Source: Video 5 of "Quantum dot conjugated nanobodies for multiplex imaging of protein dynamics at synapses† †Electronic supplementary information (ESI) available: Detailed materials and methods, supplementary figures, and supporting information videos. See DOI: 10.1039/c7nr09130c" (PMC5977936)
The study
The authors attach quantum dots (QDs) to small single-domain antibodies (nanobodies) against GFP or RFP, and use them to follow single tagged membrane proteins on living cells, including rat neurons.

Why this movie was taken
It is the two-colour test. Rat hippocampal neurons (apparently in culture) express the GABA-A receptor α2 subunit with an extracellular SEP tag (a GFP variant) and GPI-RFP, a lipid-anchored membrane protein. Green: QDs emitting at 605 nm, on the GABA-A receptors. Red: QDs emitting at 705 nm, on the GPI-anchored proteins. Violet/magenta: synapses, marked by α2-SEP clusters. Single panel of a dendritic shaft, live widefield imaging with an image splitter. Circles and lines appear to be tracking overlays marking detected spots and their paths; the meaning of the white or pale tracks is not stated. 398 frames; frame interval and scale are not given.

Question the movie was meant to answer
How do the two labelled proteins move in the same dendrite, at and away from synapses?

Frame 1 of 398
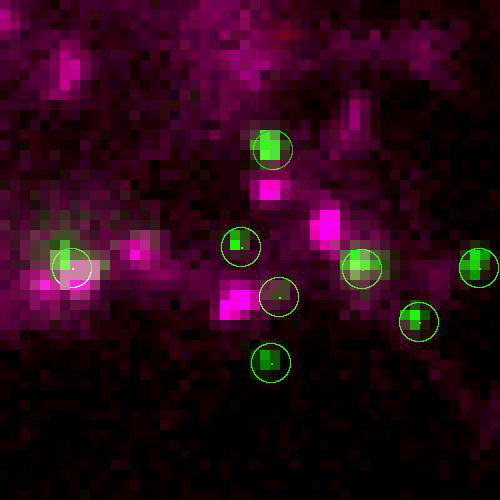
This stretch of dendrite carries inhibitory synapses, where GABA-A receptors lie opposite GABA-releasing terminals and open chloride channels that usually dampen firing. In other work, gephyrin and its partners hold α2-containing receptors beneath the terminal, but only transiently: receptors diffuse in the plasma membrane, are slowed at the synapse and escape again, so synaptic strength depends partly on this exchange. The GPI-anchored RFP sits only in the outer lipid leaflet, with no cytoplasmic tail to grip the scaffold, so it should report how freely membrane lets a protein move. Nanobody-linked quantum dots reach only surface copies, and the experiment asks whether the two proteins explore the same membrane differently.

At the start, α2-SEP is concentrated in several compact clusters above a weaker signal along the shaft, as expected for receptors gathered at synapses. Eight receptor dots are marked. One overlaps the cluster group at the left end of the dendrite; most others lie beside clusters or apart from them, so the sampled receptors appear to include both synaptic and extrasynaptic ones, though blur prevents firm assignment at the cluster edges. No GPI-RFP dot is clearly detected, perhaps because its dots are blinking. Mobility cannot yet be judged from position alone.

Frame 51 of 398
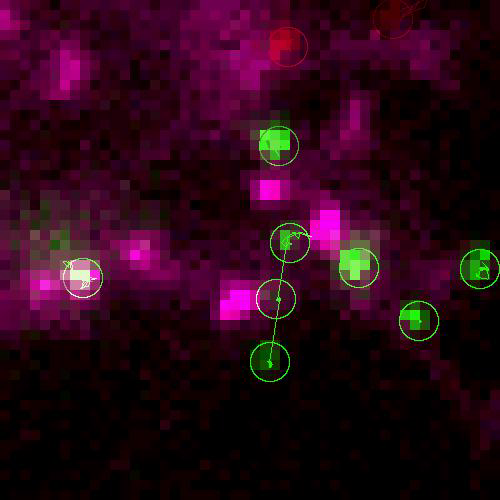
The α2 receptors differ sharply in mobility. Most of the marked ones stay within small patches, but one between clusters, almost still until frame 21, leaves its patch from 22, crosses to the neighbouring synaptic cluster by about 34–37, stays near its edge until about 43, then backs off slightly. That fits release from a local tether followed by lateral diffusion into brief contact with a synapse, without capture, though blur cannot show whether it touched the scaffold. The long straight line joining it to the nearly still dots below is probably a tracking mislink, not a receptor's path.

At the left-end synapse, the receptor signal has two lobes in the first frames, one beside the α2-SEP cluster and one on it. The single track moves onto the cluster as the outer lobe dims after about frame 10, so two blinking receptors probably share the site and one receptor's confinement cannot be read from that track. Dots well away from clusters are also almost still, so stillness is not proof of synaptic anchoring; some may be stuck to the coverslip or held in endosomes.

GPI-RFP is now visible. One dot near the top flickers nearly in place and another beyond it moves more. The most mobile signal carries no marker: it flashes beside the upper receptor at 6–8, reaches the smaller cluster's edge by 22–23, and by 35–50 shifts about between that cluster and the central one, as a freely diffusing lipid-anchored protein would.

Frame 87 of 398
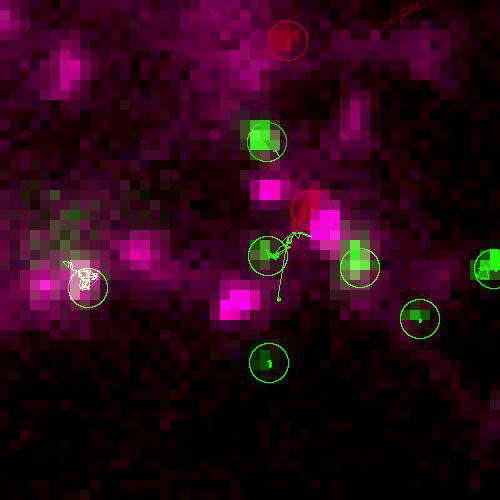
The two proteins now share a patch of membrane. GPI-RFP is tracked from about frame 63 beside the central synaptic cluster and goes back and forth along its flank and up to the smaller cluster, close to where the α2 receptor approached earlier. Its wide path is expected without a cytoplasmic anchor. The top GPI dot barely moves, however, so a lipid anchor does not guarantee mobility.

A second α2 receptor gives up its patch. The one beside the lower cluster, nearly still for about 60 frames, drifts toward the central synapse from 63, wanders between the clusters and is lost by about 75, so it was loosely held rather than stuck to the coverslip. The first wanderer retreats further from the central synapse, mostly between 63 and 69, then lingers in the shaft, which supports a transient encounter rather than capture.

At the left-end synapse the lobe over the cluster dominates, so the compact path there mostly reports the receptor on the α2-SEP; that fits scaffold confinement, but the dimmer neighbour still pulls the fitted position. The upper and far-right receptors shift in opposite directions while the stillest ones do not move, so these shifts are not stage drift.

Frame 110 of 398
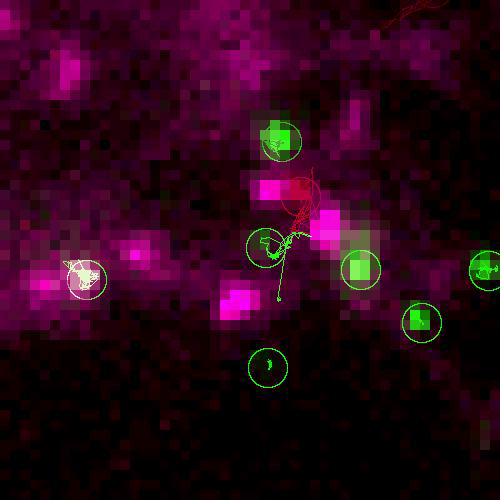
The lipid-anchored GPI-RFP molecule moves from the flank of one synapse toward another. It stays beside the central cluster through about frame 99, shifts abruptly by frame 101 into the membrane beyond the smaller neighbouring cluster, then comes back to that cluster's edge by frame 110. This fits free diffusion past synapses without scaffold capture, although blur leaves open whether it enters either one.

The wandering α2 receptor continues to explore the shaft between clusters, adding a small loop without returning to the central synapse, so its earlier approach still looks like a failed or very brief encounter. At the left-end synapse, the track swings off the cluster around frames 96–102 while the lobe beside the cluster brightens, and swings back as that lobe fades. The swing is therefore better explained by two blinking receptors sharing one track than by release and recapture of a single one. The top GPI spot dims by frame 110, perhaps by blinking.

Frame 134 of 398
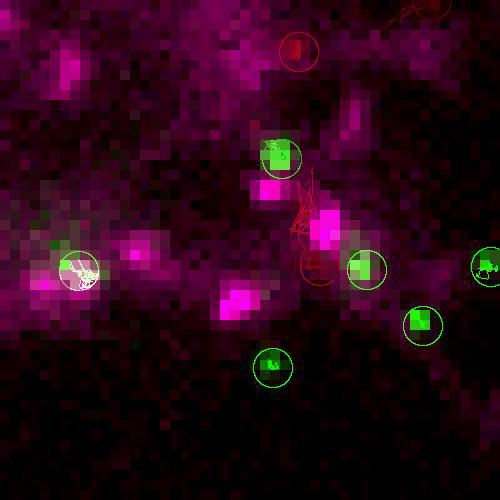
The lipid-anchored GPI-RFP molecule again passes a synapse without being held. It leaves the smaller cluster's edge by frame 114, lingers along the central cluster's flank through about frame 130, then moves abruptly past it into the neighbouring shaft membrane by frames 132–134. Lingering could reflect crowding or local membrane shape, but its departure argues against stable trapping.

The α2 receptor spots, including the stillest, slip slightly together around frames 117–123, by roughly a tenth of a synaptic cluster's length, so part of every shift then is drift. The upper receptor goes further on its own: from about 127 to 134 it moves toward the smaller cluster while the still ones stay put, which fits diffusion toward the synapse; capture is not shown. At the left end, the track moves off the cluster as the receptor signal beside it brightens again from about 125, as expected if two blinking receptors are being followed as one.

The wandering receptor's track ends by frame 114, so its fate is unknown: blinking, leaving focus or lost tracking all fit. A nearly still GPI spot is again detected near the top from frame 114, perhaps a blinked-off dot returning.

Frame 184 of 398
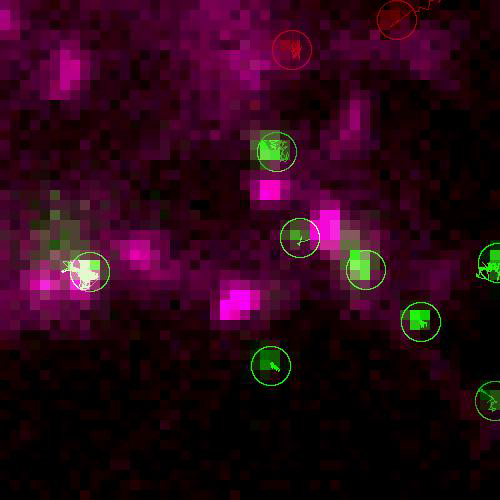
A second α2 receptor, or perhaps the lost wanderer reappearing, now explores the shaft beside the central synapse. It is detected by frame 142, and its path reaches toward the cluster and back through frame 167. After a gap at frame 176, a spot with a fresh short track lies closer to the synapse's flank. That fits repeated diffusive encounters, but the gap leaves its identity uncertain and capture is not shown.

The upper receptor has retreated from the smaller cluster by frame 159, mostly before the small shared drift of all spots reverses, so its earlier approach did not lead to trapping. At the left end, the track sits off the cluster at about 145–165, when the lobe beside it is bright, and returns onto the cluster by 176 as that lobe dims; again this looks like two receptors alternating in brightness, not one crossing its patch.

The central GPI track ends by frame 142, although faint GPI signal recurs between the two clusters; the molecule may have become too blurred or dim to fit. Another GPI molecule moves inward through upper membrane, mainly after frame 167, while its neighbour stays nearly still.

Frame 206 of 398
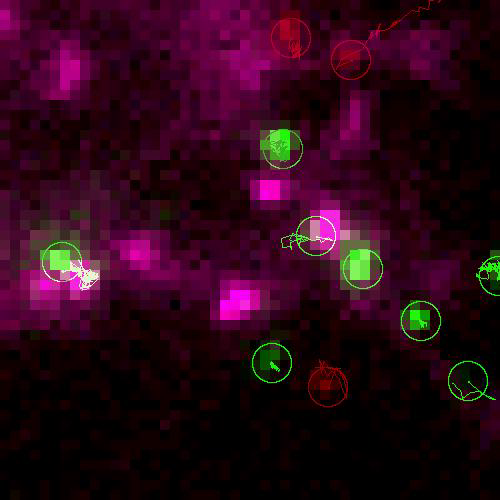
The α2 receptor beside the central synapse now comes closer than in any earlier encounter. It wanders on the flank through about frame 195, approaches by 199, and by 202 overlaps the cluster's edge, still there at 206 with little signal left on the flank. That is what diffusion into a synapse would look like, but so brief an overlap cannot separate scaffold binding from passing contact.

At the left end, the track drifts off the cluster from about frame 195 to 206, no further than it reached before, as the receptor lobe on that side brightens. A second, blinking receptor explains this more simply than release from the scaffold. The lower-right receptor roams the extrasynaptic membrane, with a gap at frame 195.

The upper GPI-RFP molecule keeps moving inward, fastest between frames 199 and 202; its fairly straight path may follow a narrow strip of membrane. The long-still top GPI spot makes a small step outward at 205, so its confinement is loose. Another, dim GPI spot appears by frame 195 away from clusters and shifts widely, so it is either freely diffusing or poorly localised.

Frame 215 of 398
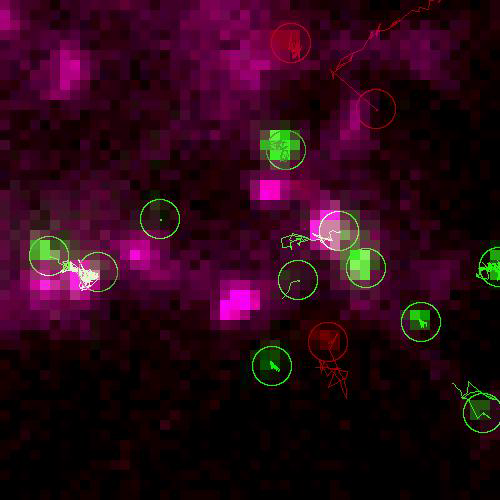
The α2 receptor that reached the edge of the central synapse now moves into it. It hesitates at the edge in frame 207, overlaps the α2-SEP cluster by 209, shifts toward its far side by 211 and stays over that side through 215. Receptor signal fills the cluster core while the flank it came from goes dark, so this is the clearest entry so far; slower movement after crossing could mean scaffold binding, but the stay is too short to show capture. Tracks turn paler over brighter α2-SEP, so pale probably marks synaptic positions.

At the left-end synapse, the tracked spot returns a little toward the cluster through frame 212, then two spots are marked on opposite sides from 213. The tracker now separates the two receptors whose combined signal it had followed as one, and the outer one lies further from the cluster than before.

The lower GPI-RFP molecule moves toward the shaft between frames 209 and 212, then lingers, fitting diffusion with pauses. The upper GPI track's sudden jump by 215 ends on almost no signal, so it is probably a mislink.

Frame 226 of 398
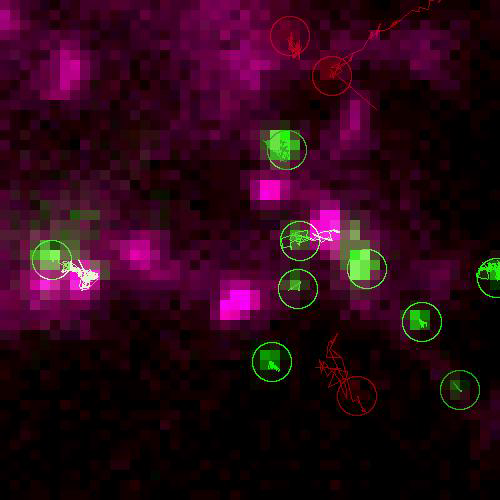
The α2 receptor that entered the central synapse leaves it again. It stays over the far side of the cluster through frame 219, moves back to the near edge by 221, and by 222–226 is again exploring the flank it came from. A visit of roughly a dozen frames followed by a quick exit fits weak or brief binding to the gephyrin scaffold, or crowding that slows the receptor; lasting capture is ruled out for this visit. Its marker turns from pale to the ordinary receptor shade as it leaves, strengthening the reading that pale means synaptic.

At the left-end synapse, two spots coexist through frame 224, supporting two receptors there; by 226 only the outer one is detected, probably because the other blinked.

The lower GPI-RFP molecule reverses away from the shaft, fastest between frames 219 and 221, then lingers. The upper one is back at its earlier position by 217 and stays nearby, confirming the jump as a mislink and showing that a mobile lipid-anchored protein can pause too.

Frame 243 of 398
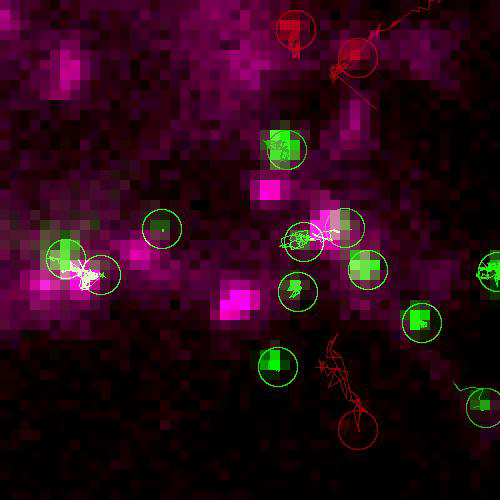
A second, dimmer α2 receptor is now marked over the far side of the central synapse from about frame 227, dropping out only around 235, probably by blinking. Receptor signal was already present on that side throughout the mobile receptor's visit, separate from the signal that filled the core and then left, so the earlier entry and exit need not be a switch between the two. The mobile receptor touches the near edge at 229, backs off by 235 and is close again by 240, without crossing, while its neighbour stays, as a more strongly held receptor would.

The left-end synapse looks similar: two spots now coexist throughout, the outer one creeping inward while the other barely shifts, which confirms two receptors there. The lower-right extrasynaptic receptor moves quickly by 229, again by 235, then lingers. Around 228 the still receptors slip slightly together, so the smallest shifts then are drift.

The inward-travelling upper GPI-RFP molecule steps back along its old path at 235, returns, and steps back again by 243, favouring random diffusion over directed transport. The lower one lingers until 240, then jumps away from the shaft by 243 on weak signal.

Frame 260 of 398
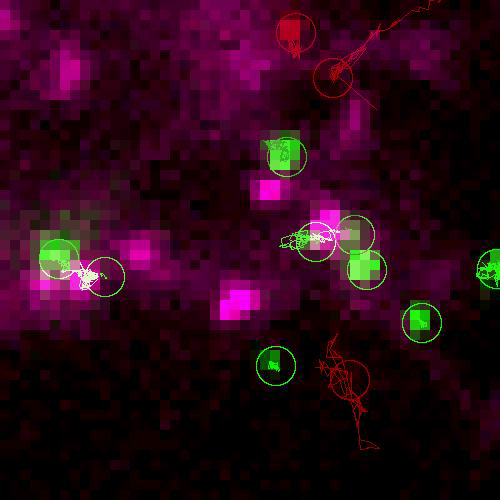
The mobile α2 receptor at the central synapse resumes crossing its edge. It overlaps the α2-SEP cluster at frame 249, is back on the flank by 251, then enters again and stays over the cluster's near side from 254 to 260. A separate spot stays marked on the far side throughout, so two receptors are present at this synapse. Such repeated short visits fit weak, reversible binding to the scaffold, though blur at the edge could mimic some crossings.

At the left end, the inner spot drops out at 251 and is almost dark at 260, but recurs in the same place, as a blinking dot on a nearly immobile receptor would; the outer one stays bright.

The lower GPI-RFP molecule turns back toward the shaft between frames 249 and 257, then pauses. Its stepwise return suggests the outward excursion was probably real, despite weak signal. The upper one retreats by 251 and returns by 260, retracing the same strip, as random diffusion in a narrow membrane path would. The top GPI spot also moves outward by about 248, stays there until 255 and comes partly back by 260, so it is no longer confined to one patch.

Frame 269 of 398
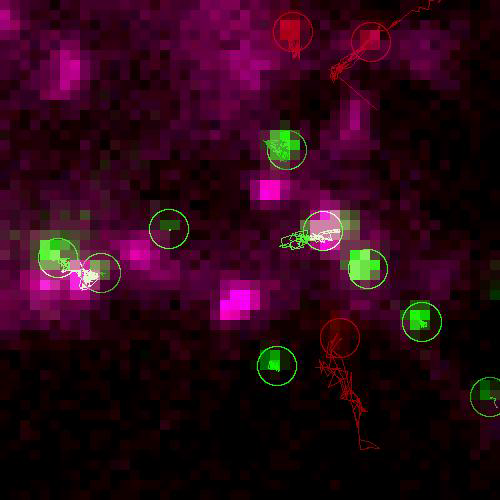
The mobile α2 receptor probably goes deeper into the central synapse. It slips back to the flank at frame 261, lies over the cluster by 263, reaches the far side by 265 and stays there through 267, then returns toward the middle by 269. Receptor signal over the cluster core rises as this happens, supporting real entry. However, the separate far-side marker is lost after 260, so the tracker may be blending two receptors, and the crossing cannot be read as capture by the scaffold.

At the left-end synapse, the inner spot blinks off at 263 and returns with visible signal by 269, restoring confidence in two receptors.

The lower GPI-RFP molecule drifts toward the shaft from 263 to 269, brightening at 266–267, so this movement is probably real. The upper one jumps outward along its strip between 261 and 263, then lingers there through 269. The two molecules move independently, fitting separate diffusion rather than shared flow or drift.

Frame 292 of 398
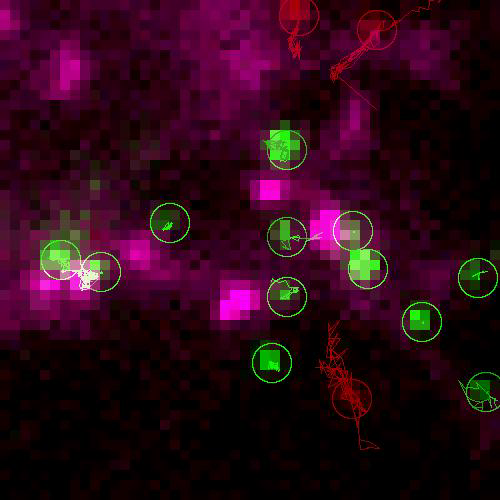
The two α2 receptors at the central synapse now separate clearly. From frame 273, one spot withdraws from the cluster's near edge into the flank by 281–284, while another stays on the far side. When the far-side marker drops out at 288, the long old track vanishes with it, so the tracker had passed the wanderer's path to that receptor. The wanderer itself had nonetheless been in the cluster: its flank was dark and the core bright just before, and the flank fills again as it withdraws. It still fits weak or brief synaptic contact, and its neighbour longer retention.

Another α2 receptor appears by 271–273 and wanders between the central and lower clusters without being captured. One extrasynaptic receptor disappears from 277 to 284 and returns in place by 288, as expected for a blinking dot on a nearly immobile receptor.

The lower GPI-RFP molecule retraces its path away from the shaft, mainly at 277–281 and 288–292. The top one repeats its shuttle, outward by 277, partly back by 284, then out again, so it is loosely confined to a short strip.

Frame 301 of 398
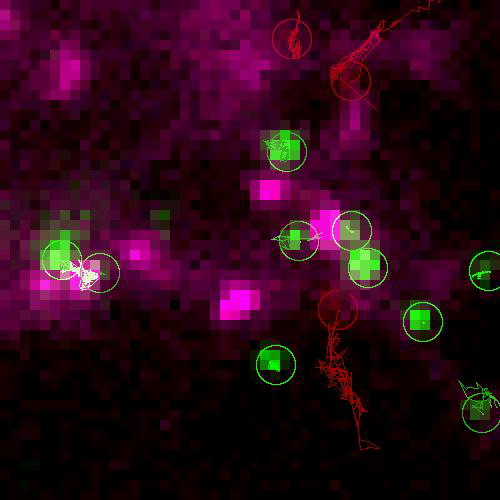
Both GPI-RFP molecules head back inward, with pauses and reversals, as expected for lipid-anchored proteins diffusing in restricted strips of membrane. The lower one shifts toward the shaft by frame 297, steps back at 298, advances at 299, then jumps to the shaft edge below the central synapse by 301; signal there is very weak, so the last step is less certain. The upper one moves inward mainly from 297 to 301. The top one returns to its old patch by 297, supporting loose confinement.

At the central synapse, the mobile α2 receptor turns back toward the cluster from about 298 but has not crossed its edge by 301. The redetected far-side receptor shifts only slightly, fitting longer retention and supporting the two-receptor reading. The lower-right extrasynaptic receptor extends its range, mostly by 299.

The receptor between the central and lower clusters drops out by 301, so its fate is unknown. At the left end, the inner spot vanishes at 297–298 and returns nearby, as blinking would produce.

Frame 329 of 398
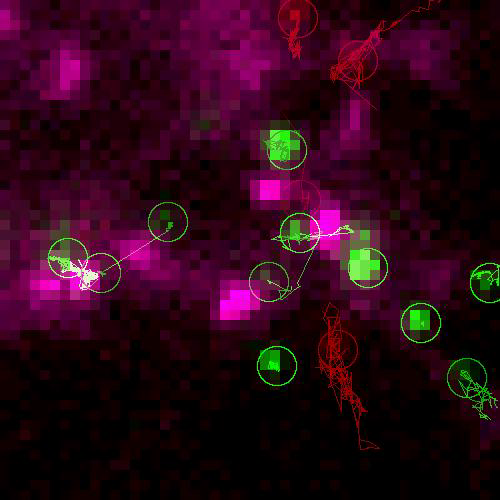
The mobile α2 receptor probably makes another short visit to the central synapse. It closes on the edge by frame 306, and at 310 receptor signal brightens over the α2-SEP cluster's near side while its own flank marker is missing; by 315 a spot is back on the flank. The far-side receptor stays marked until 324, fitting longer retention, then loses its marker at 329 although signal remains there. The long track now spanning the cluster therefore probably joins two molecules rather than recording a crossing.

Straight links to the dim receptors below this synapse and beyond the left-end pair also look like mislinks; the latter receptor was already visible, unmarked, at 301.

The lower GPI-RFP molecule remains at the shaft edge at 306, travels outward by 315, returns by 324 and leaves again, making the earlier edge visit more credible and favouring diffusion within a narrow strip. Another, very weak GPI spot appears between the central and smaller clusters by 320. The lower-right receptor moves back and forth without a synapse, showing that extrasynaptic α2 can be mobile too.

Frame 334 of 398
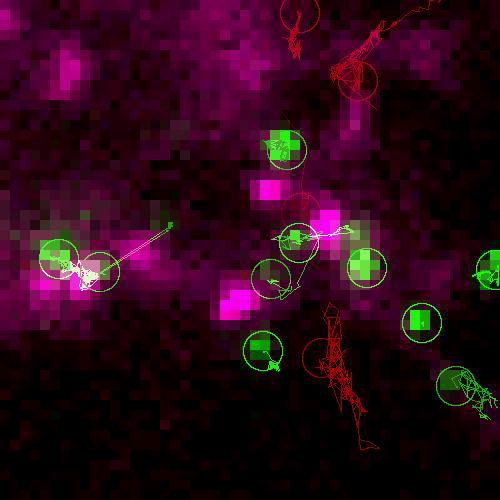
A receptor that had been nearly still since the start now slips out of its patch. The α2 receptor below the lower cluster shifts outward from 332 and mostly by 333, toward that cluster but without reaching it, while its bright neighbour to the right stays put, so stage drift is not the cause. Its dot moves along with the track, so I should weaken my earlier suggestion that such dots may be stuck to the coverslip, at least for this one: it was more probably held by loose tethering or a small membrane compartment, although movement of an internalised receptor remains possible.

The mobile receptor at the central synapse lingers on the flank without entering. At the left end, the track's straight link doubles back by 333 once the inner spot is redetected, confirming a mislink.

The upper GPI-RFP molecule travels beyond the inner end of its strip through 332, toward a faint α2-SEP patch, then edges back. This fits diffusion in a membrane region wider than its earlier path suggested, though its signal is weak.

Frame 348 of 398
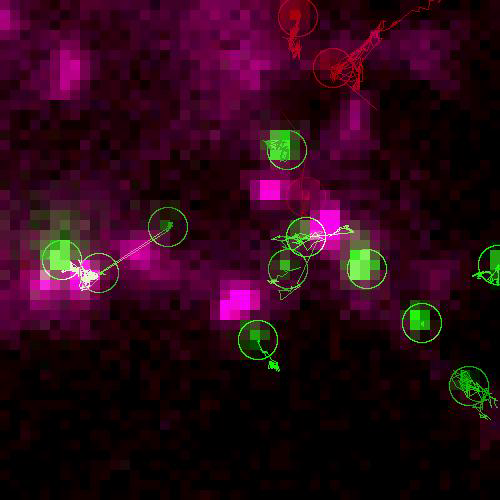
The mobile α2 receptor makes another short visit to the central synapse. By frame 339 its dot has left the flank and overlaps the α2-SEP cluster's near side, where it stays through 343 before returning to the flank by 346 and edging back by 348. The flank is empty of its signal during the visit, and no far-side receptor is marked, so the track is unlikely to have switched molecules; signal from the far-side receptor remains in place. The receptor only reaches the near side this time. A short stay with quick exit fits weak scaffold binding or simple crowding.

The receptor between the central and lower clusters drifts toward that same flank by 346, then partly back. The receptor that slipped from its patch holds its new position until 343, then steps nearer the lower cluster without reaching it, so its release persists.

At the left end, the dim receptor beyond the pair now carries its own marker, supporting a separate molecule.

The upper GPI-RFP molecule returns to its former inner resting place by 346, while the lower one shuttles until its track ends by 348, fate unknown.

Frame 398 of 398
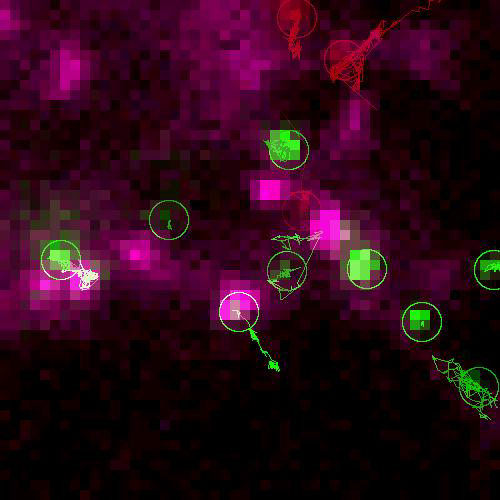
The α2 receptor that slipped from its long-held patch now enters the lower inhibitory synapse. It spends about frames 350–386 just outside the α2-SEP cluster, stepping back and forth, then crosses the edge within a few frames and overlaps the cluster from 388 to the end. Receptor signal leaves the outside position and appears over the cluster while its neighbours stay put, so this is a believable case of lateral diffusion delivering an extrasynaptic receptor to a synapse. The movie ends too soon to show gephyrin capture.

At the central synapse, the mobile receptor makes one of its longest visits: it hovers at the edge from about 349, lies over the core at about 360–373 while the flank goes dark, and is back on the near flank by 376. The separately marked far-side receptor at 382 again shows two receptors there. Both lose their markers by 398. At the left end, the inner receptor goes dark after about 350, with brief flashes near 390. The lower-right receptor explores further toward the shaft, then returns, so extrasynaptic α2 remains mobile.

The upper GPI-RFP molecule moves out along its strip by 373 and back by 390. Unmarked GPI signal flashes again along the lower strip, reaching the membrane just below the central synapse at 367–371 before appearing further out by 380–386, probably the lost lower molecule. A dim GPI spot stays between the central and smaller clusters. Overall, both proteins mix movement with local confinement; only α2 receptors show convincing synaptic visits here, in a very small sample.

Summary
GABA-A receptors containing α2 diffuse in the dendritic membrane and, in other work, are slowed and held briefly at inhibitory synapses by gephyrin (PMC5780843). GPI-RFP lacks a cytoplasmic tail to grip that scaffold. The α2-SEP picture behaves as one still image, so it marks where synapses were but cannot show whether they moved; a small shared drift, about a tenth of a cluster's length, separates it from the dots later on. At the left-end synapse two blinking receptors are present from the first frames; the single track before frame 213 follows their combined signal. At the central synapse, a mobile receptor repeatedly enters or touches the cluster and leaves again (202–221, 249–277, 304–313, 339–343, about 349–375), while a dimmer receptor persists on the far side. GPI-RFP moves along the membrane past the smaller and central clusters from about frame 20 to 140 without being held, while others shuttle along narrow paths or pause. Some extrasynaptic α2 receptors roam and others hardly move. Three that were still slip free: one from frame 22, one from 63, and one from about 332 that waits outside the lower synapse and lies within its cluster from 388. Whether the scaffold captures it is unknown.

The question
The movie answers this partly. Both proteins mix diffusion with local confinement, independently of each other. At synapses, α2 receptors show longer retention (the far side of the central cluster) and brief, reversible entries, best at 202–221, when the flank empties as the core fills. One moves from extrasynaptic membrane into a synapse (332–398). GPI-RFP skirts synapses without convincing entry or retention. Away from synapses neither protein is uniformly mobile. Over 20 frames the roaming α2 receptors typically move about 0.4 of the central cluster's length, the two shuttling GPI-RFP molecules 0.5–0.65, the stillest α2 receptors under 0.05; part of this is fitting error on dim dots. Quick exits do not prove scaffold binding, because in other work lipids, including GPI-anchored GFP, and receptors without a local anchor are also slowed at synapses by crowding and barriers (PMC3418229). Few molecules, blinking, mislinks, blur and missing time and length scales prevent measuring diffusion coefficients or dwell times.

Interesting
1. Three long-confined α2 receptors are released (22, 63, 332); the first touches a synapse and the last enters one. Extrasynaptic confinement may therefore hold a reserve: extrasynaptic endocytic zones have been proposed as such a store (PMC5780843), and radixin holds α5 receptors outside synapses (PMC4411296). The movements are clear, the tether and the surface location are not. A membrane-impermeant dot quencher, a clathrin marker and blocking the receptor–AP2 interaction would test it; many longer tracks would give release rates.

2. GPI-RFP shuttles along narrow strips (180–398), and α2 at the lower right follows a similarly elongated path. They may occupy thin processes, possibly axons or filopodia. The elongation is fairly certain, its cause is not. A membrane dye with super-resolution imaging, and axonal and dendritic markers, would show the geometry.

3. GPI-RFP (about 35–130) and α2 (34–63 and 142–395) both linger along the same side of the central synapse. Crowding or membrane shape, rather than gephyrin, could slow both there. This is tentative, from one synapse. Mapping both proteins around many synapses, with gephyrin knockdown and smaller probes, would test it.

